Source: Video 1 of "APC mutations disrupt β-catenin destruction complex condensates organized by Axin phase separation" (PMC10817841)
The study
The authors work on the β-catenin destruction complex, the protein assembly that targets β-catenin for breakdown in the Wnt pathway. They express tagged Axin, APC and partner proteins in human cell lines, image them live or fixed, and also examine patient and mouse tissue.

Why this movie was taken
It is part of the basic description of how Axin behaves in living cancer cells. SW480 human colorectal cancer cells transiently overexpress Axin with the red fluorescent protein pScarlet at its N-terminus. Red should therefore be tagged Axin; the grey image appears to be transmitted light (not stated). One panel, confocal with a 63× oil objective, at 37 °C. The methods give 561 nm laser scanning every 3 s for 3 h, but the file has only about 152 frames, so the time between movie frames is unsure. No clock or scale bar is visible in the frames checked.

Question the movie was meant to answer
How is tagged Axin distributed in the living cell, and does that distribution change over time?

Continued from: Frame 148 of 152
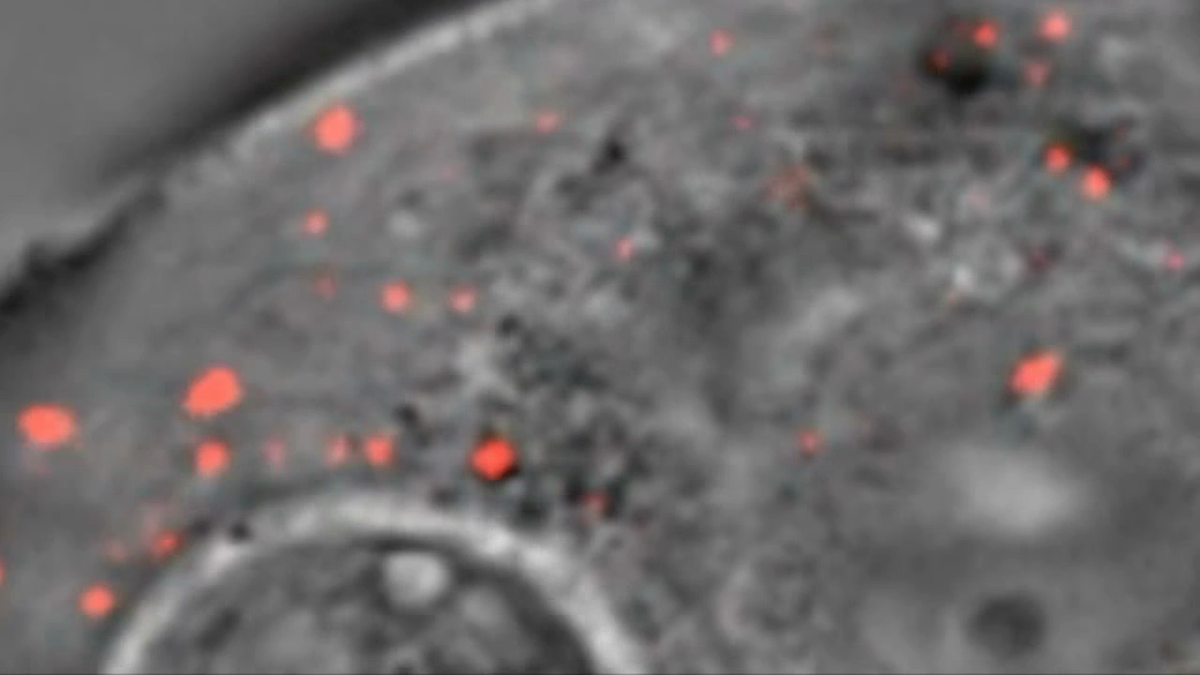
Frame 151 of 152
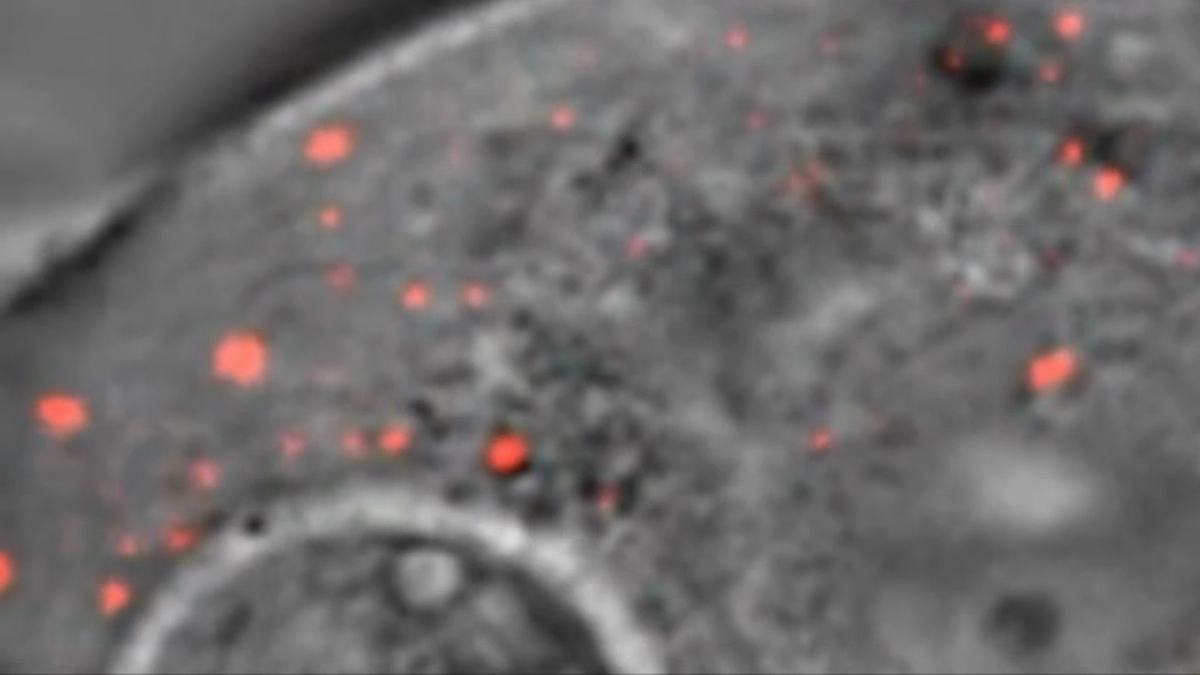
The fused Axin assembly rounds up again and leaves its small neighbour. The oval of frame 148 is broader and slightly angular at frame 149, then nearly round by frame 150, with no notch or tail. Relaxation of a cohesive, perhaps gel-like body, with DIX contacts rearranging inside it, fits this best. Its broader outline could also reflect a change of depth or orientation, since its area is nearly unchanged, and an earlier round phase proved temporary.

The small punctum moves the opposite way, toward the rounded compartment, and is dimmer by frame 150. Their separation argues against a lasting tether or uptake after the earlier tail; the dimming could be Axin loss or movement out of focus. The neighbouring large body turns lobed at frame 149 and is compact again at frame 150, another brief shape change. Beside the rounded compartment, the border spot and faint specks persist. Frame 151 repeats the image of frame 150, so it adds no test of stability.

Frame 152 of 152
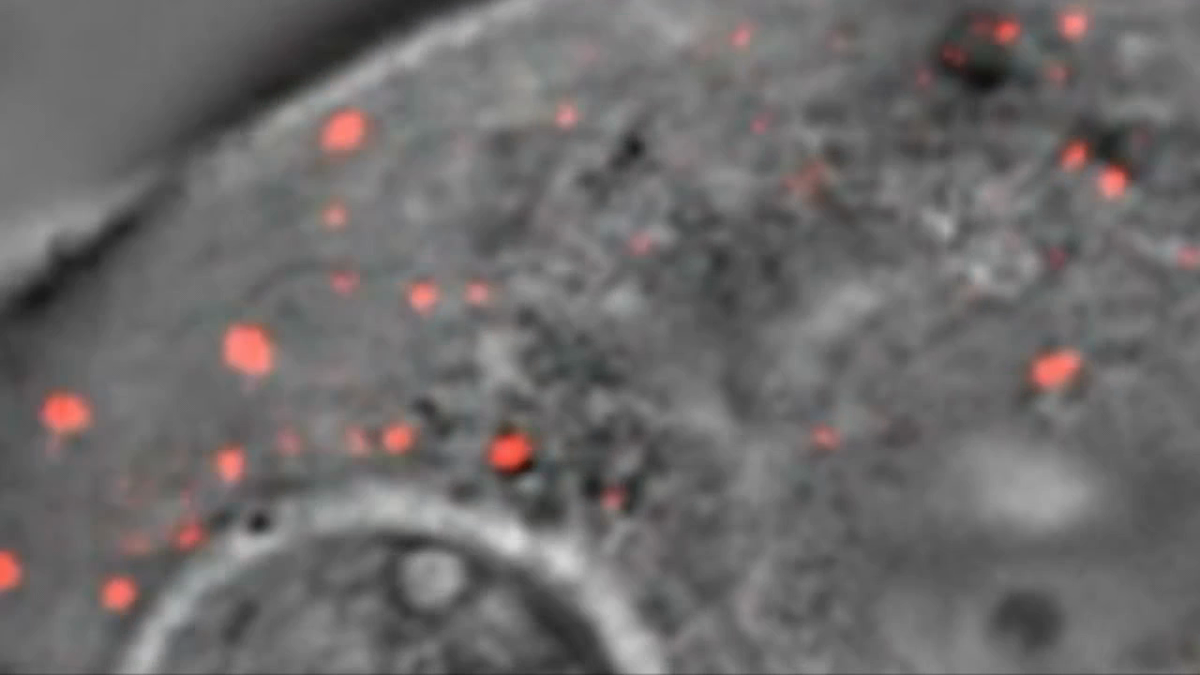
The fused Axin assembly stays a single body to the end, but its shape is still changing: it turns slightly angular and elongated, with a faint wisp on the side facing the small punctum. It is cohesive, and perhaps gel-like, rather than a settled droplet. The small punctum brightens and tightens as it shifts inward, so its earlier dimming was not lasting Axin loss. Recondensation through DIX contacts or a return to focus could explain this recovery.

The edge body keeps its place relative to the cell, so the whole-image drift at this point is not its own movement, whereas the large body near the upper membrane turns and shifts toward that membrane. Beside the rounded compartment, one faint spot spreads into a streak while the border spot persists.

Over the whole movie, tagged Axin remains in discrete, mainly cytoplasmic assemblies that move and change shape; several become larger, and one large pair fuses and stays joined. Overexpression, the thin focal plane and the uncertain frame interval leave native behaviour and exchange rates unresolved.

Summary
Axin scaffolds the β-catenin destruction complex, and in other work its DIX domains form rapid, reversible polymers (PMC3352083). In this SW480 cell, overexpressed tagged Axin is already in cytoplasmic puncta at frame 1, mostly small or ragged. The number of visible assemblies stays near 16, but large ones rise from about three (frames 1–20) to six (frames 131–152) and total labelled area grows by roughly 60%. Axin therefore coarsens; coalescence alone would not add area, so recruitment, continued synthesis or entry into the focal plane must contribute. Some bodies grow steadily: one near the upper membrane enlarges about fivefold (frames 98–121), while a bright punctum at the granular border fades away (frames 105–128). Others switch between compact and speckled states (smooth cytoplasm, frames 52–55 and 61–65). Two large bodies touch and part twice (frames 67–70 and 118–120), join at frame 121, are nearly round by frame 128 and stay one body to frame 152. Their merged area fits two spheres fusing at constant volume. Not all joining lasts: the elongated body across the granular cytoplasm, joined at frame 74, is two puncta from frame 118. Clock times are uncertain. Only 106 of the 152 frames are separate images, the rest being repeats, so the movie spans about 5 minutes at 3 s per image, or 3 h at about 103 s. Rounding after fusion thus took either about 15 s, as in a fluid droplet, or about 9 minutes, as in a far more viscous or gel-like one.

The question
The movie answers it partly. The distribution is clear: tagged Axin forms discrete, mainly cytoplasmic assemblies with little visible signal between them throughout. The distribution also changes: assemblies move, several become larger, and one pair fuses durably (frames 121–152). A faint signal beside the pale inclusion of a probable nucleus, seen from about frame 25, becomes a curved body (frame 93), then a dense one (frames 121 and 152) in nearly the same place; whether it lies in, above or beside that compartment is unknown. Dispersal, exchange and most brief fusions remain uncertain because one thin plane cannot separate them from vertical movement: several bodies vanish and return at full size within one or two images. One overexpressing cell cannot show native behaviour. In other work, Axin at near-native levels in 293T cells sat in one or two perinuclear puncta at the centrosome, and many cytoplasmic condensates formed only at higher levels (PMC9457612).

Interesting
1. Contact without fusion. The two large bodies touched twice and approached several more times before joining. A surface barrier, slow internal rearrangement or cytoskeletal tethering could delay fusion. Confidence is low to moderate, since each contact lasted only one or two separate images and depth overlap could mimic it. Fast z-stacks, photoconverted Axin and DIX point mutants would test this.

2. Axin at dark structures. One bright body stays beside dark granules, and puncta appear around another dark structure, absent there at frame 1 but present from about frame 20. Axin may dock on lysosomes or lipid droplets, or simply be trapped by crowding. The proximity is clear; docking is a guess. LAMP1 and lipid-droplet markers with 3D co-tracking would test it.

3. Growers and losers. The upper-membrane body grows while specks and puncta near it fade, and a border punctum dissolves or leaves focus at the same time. Larger condensates may draw Axin from smaller ones through the dissolved pool, as in Ostwald ripening. Confidence is low, because slow tilting of the cell through the focal plane could look alike. Z-stacks of the whole cell and local FRAP would test this, and would also show why Axin beside the large rounded compartment stays a loose cloud for so long.

